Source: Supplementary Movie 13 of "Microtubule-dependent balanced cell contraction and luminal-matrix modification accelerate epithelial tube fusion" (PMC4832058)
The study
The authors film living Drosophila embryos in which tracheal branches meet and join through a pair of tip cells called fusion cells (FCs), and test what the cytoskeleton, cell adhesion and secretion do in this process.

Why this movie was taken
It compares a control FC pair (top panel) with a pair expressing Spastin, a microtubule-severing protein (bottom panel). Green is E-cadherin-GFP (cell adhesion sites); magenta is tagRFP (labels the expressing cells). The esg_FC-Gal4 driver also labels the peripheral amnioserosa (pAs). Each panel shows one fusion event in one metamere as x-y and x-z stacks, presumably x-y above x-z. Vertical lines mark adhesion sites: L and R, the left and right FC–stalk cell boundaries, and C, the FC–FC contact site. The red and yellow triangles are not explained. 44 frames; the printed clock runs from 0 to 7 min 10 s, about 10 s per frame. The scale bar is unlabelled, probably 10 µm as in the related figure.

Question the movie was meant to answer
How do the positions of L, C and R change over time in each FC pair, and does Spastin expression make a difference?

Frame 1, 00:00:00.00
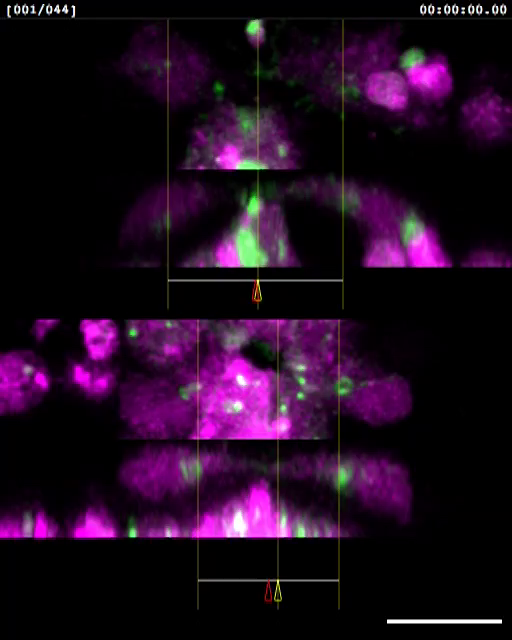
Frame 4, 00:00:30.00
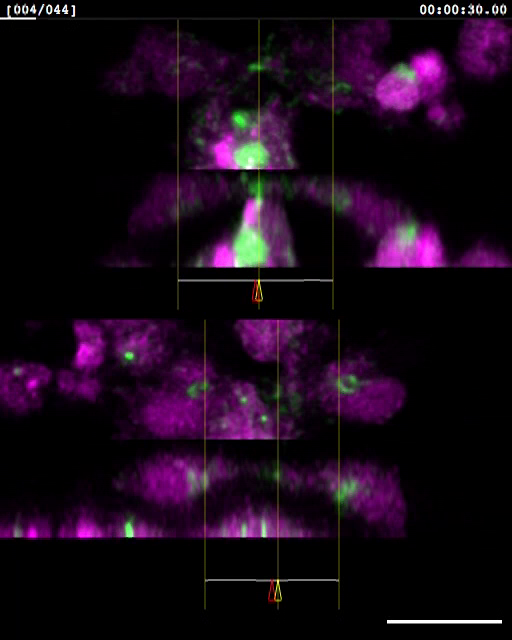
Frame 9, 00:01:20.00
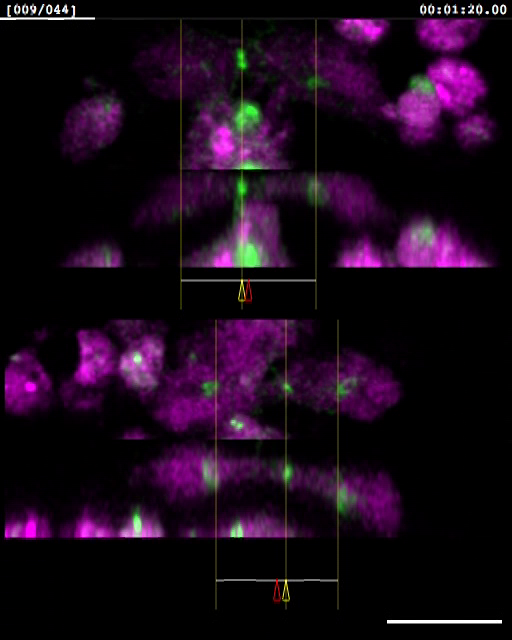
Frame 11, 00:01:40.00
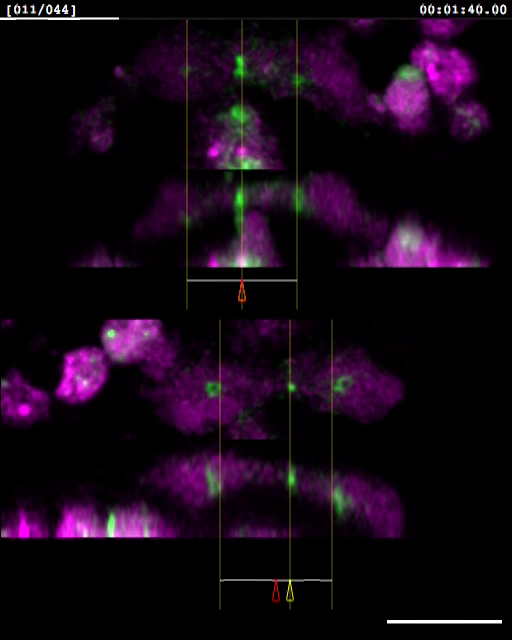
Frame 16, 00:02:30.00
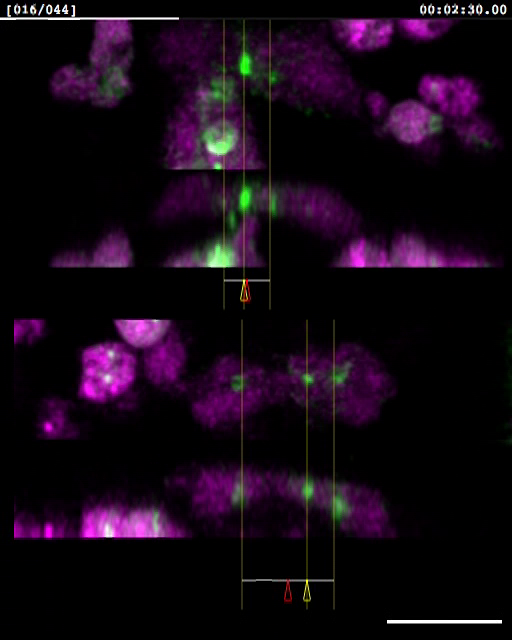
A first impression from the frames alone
Control partners stay balanced around C; with Spastin one partner lags for minutes, then symmetry recovers. In the control, L–R closes from about 15 to 2 µm by 3:30 and C stays within about 0.7 µm of the midpoint, with the longer side repeatedly catching up. With Spastin, the right side closes first. C lies up to about 1.6 µm off-centre around 2:30 and recentres only from about 4:40. The Spastin pair still contracts fully, so what looks altered is coordination and speed rather than the ability to shorten. Inference: microtubules may equalise the two cells, for example by distributing contractile regulators. One pair per condition, and the unequal starting state, limit this.

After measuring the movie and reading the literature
Severing microtubules unbalances two joining tube cells
In one filmed pair of joining fly airway cells with microtubules cut, one cell shortens well before the other and the pair evens out late; the source paper already reports this imbalance and plots it across several pairs.

What cannot be tested comes first: there is one Spastin pair and one control pair, no other supplied movie has Spastin, and Spastin level per cell is unknown.

Two tracheal fusion cells meet at a contact (C) and shorten, drawing their outer junctions (L, R) together. The observation holds. In the control, C is never more than 0.70 µm off centre in 44 frames; in the Spastin pair it is in 24 of 44, with peaks of 1.65 and 1.61 µm at frames 16 and 21. At all five matched L–R lengths the Spastin offset is larger, by 3 to 34 times. The E-cadherin kymograph, made without the L and R lines, shows the same asymmetry. Both pairs end at about 1.4-1.5 µm.

Several measurements narrow this. Peak tracking puts the Spastin pair near centre in frames 3-7, where the lines do not, so the unequal start is uncertain. The control's relative balance exceeds 0.2 in 11 of 44 frames, mostly when the pair is very short. Unperturbed pairs in two other movies are also off-centre at times, up to about +0.57 in Fig. 3c. The printed clock seems about six times too fast: only about one minute per frame fits Fig. 5a and 5d. Part of the jump at frames 28-29 is line placement.

The interpretation is partly supported. A role for microtubules in equalising partners rests on the paper's group data (Fig. 5b-d), not on this pair. Distribution of contractile regulators is untested; the authors favour a ratchet. The recovery needs no balancing mechanism: from frame 21 to 36 the left cell shortens 3.83 µm and the right only 0.61 µm, being near its final length. That passive reading is an inference from one pair. Whether the cells also pull back and forth cannot be decided: opposed steps are 6/17 against 4/16 early, and 21/37 against 13/33 overall, where the plateau and line error weigh heavily.

The finding is the paper's own. PMC4832058 states the control balance, the Spastin imbalance, the delay and the completion. Fig. 5a shows these pairs, including recentring, and Fig. 5b-e plot the measures. Fig. 4j-l adds slower and more variable E-cadherin build-up at C. What is left is minor: the plot stops at 20 min, and shared error in placing C could raise the tug-of-war score (simulation), which I cannot show happened. Retracking the authors' pairs past 20 min, with C error measured per genotype, would decide. Sound, but already published, so low interest.

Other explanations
1) Unequal start or unequal Spastin level: for, line balance +0.13 at frame 1 and a one-sided lag; against, peak tracking gives near zero in frames 3-7 and group s.d. in Fig. 5c is similar at first, then diverges; about 30% as the main cause in this pair, 15% for the group. 2) Slower contraction prolongs a normal transient offset: for, halved rate and off-centre controls in s6 and s4; against, at 5 of 5 matched L–R lengths the Spastin offset is 3 to 34 times this control's (one control pair only); about 20%. 3) Back-and-forth tug-of-war, the paper's view: for, pooled 112/180 against 72/154, and over all 43 steps here 21/37 opposed against 13/33; against, in frames 1-21 6/17 against 4/16, and lengthening steps above 0.2 µm in frames 1-30 are 8 of 58 against 4 of 58, too few to decide; about 25% for this pair. 4) Marking artefact for the whole effect: kymograph shows the same asymmetry; under 5%. Rivals overlap and do not sum to one.

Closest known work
PMC4832058 (source, opened) is nearest: same pairs, measure and conclusion. Left over: behaviour after 20 min is shown in 5a but not plotted or analysed. PMC7661041 (opened, one passage): cites earlier work that Shot, which links microtubules and actin, is needed at fusion-cell contacts; no partner balance. PMC11014958 (opened, abstract passages): microtubule and actomyosin forces balance within wing cells, not between partners. PMC5589913 and PMC5028017 (search abstracts only): a Rab35 ratchet in intercalation, and tracheal lumen connection; neither measures partner balance.

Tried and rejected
'The longer side repeatedly catches up' in control: not shown. Partner step correlations in frames 1-21 are -0.25 (control, p=0.28) and -0.27 (Spastin, p=0.25). Over 5-frame windows 0.41 and 0.34, not significant. Offset change against offset has slope -0.60 (control, p=0.01) and -0.18 (Spastin, p=0.29), but line jitter alone gives a negative slope. Over all 43 steps the correlations are 0.04 and -0.38 (p=0.01), largely including the plateau, where line error dominates. Peak tracking failed for merged late junctions and was unreliable for the control's left side. Automatic peaks in s6 were too fragmented; judged by eye. s5, s7 and s12 unsuitable.

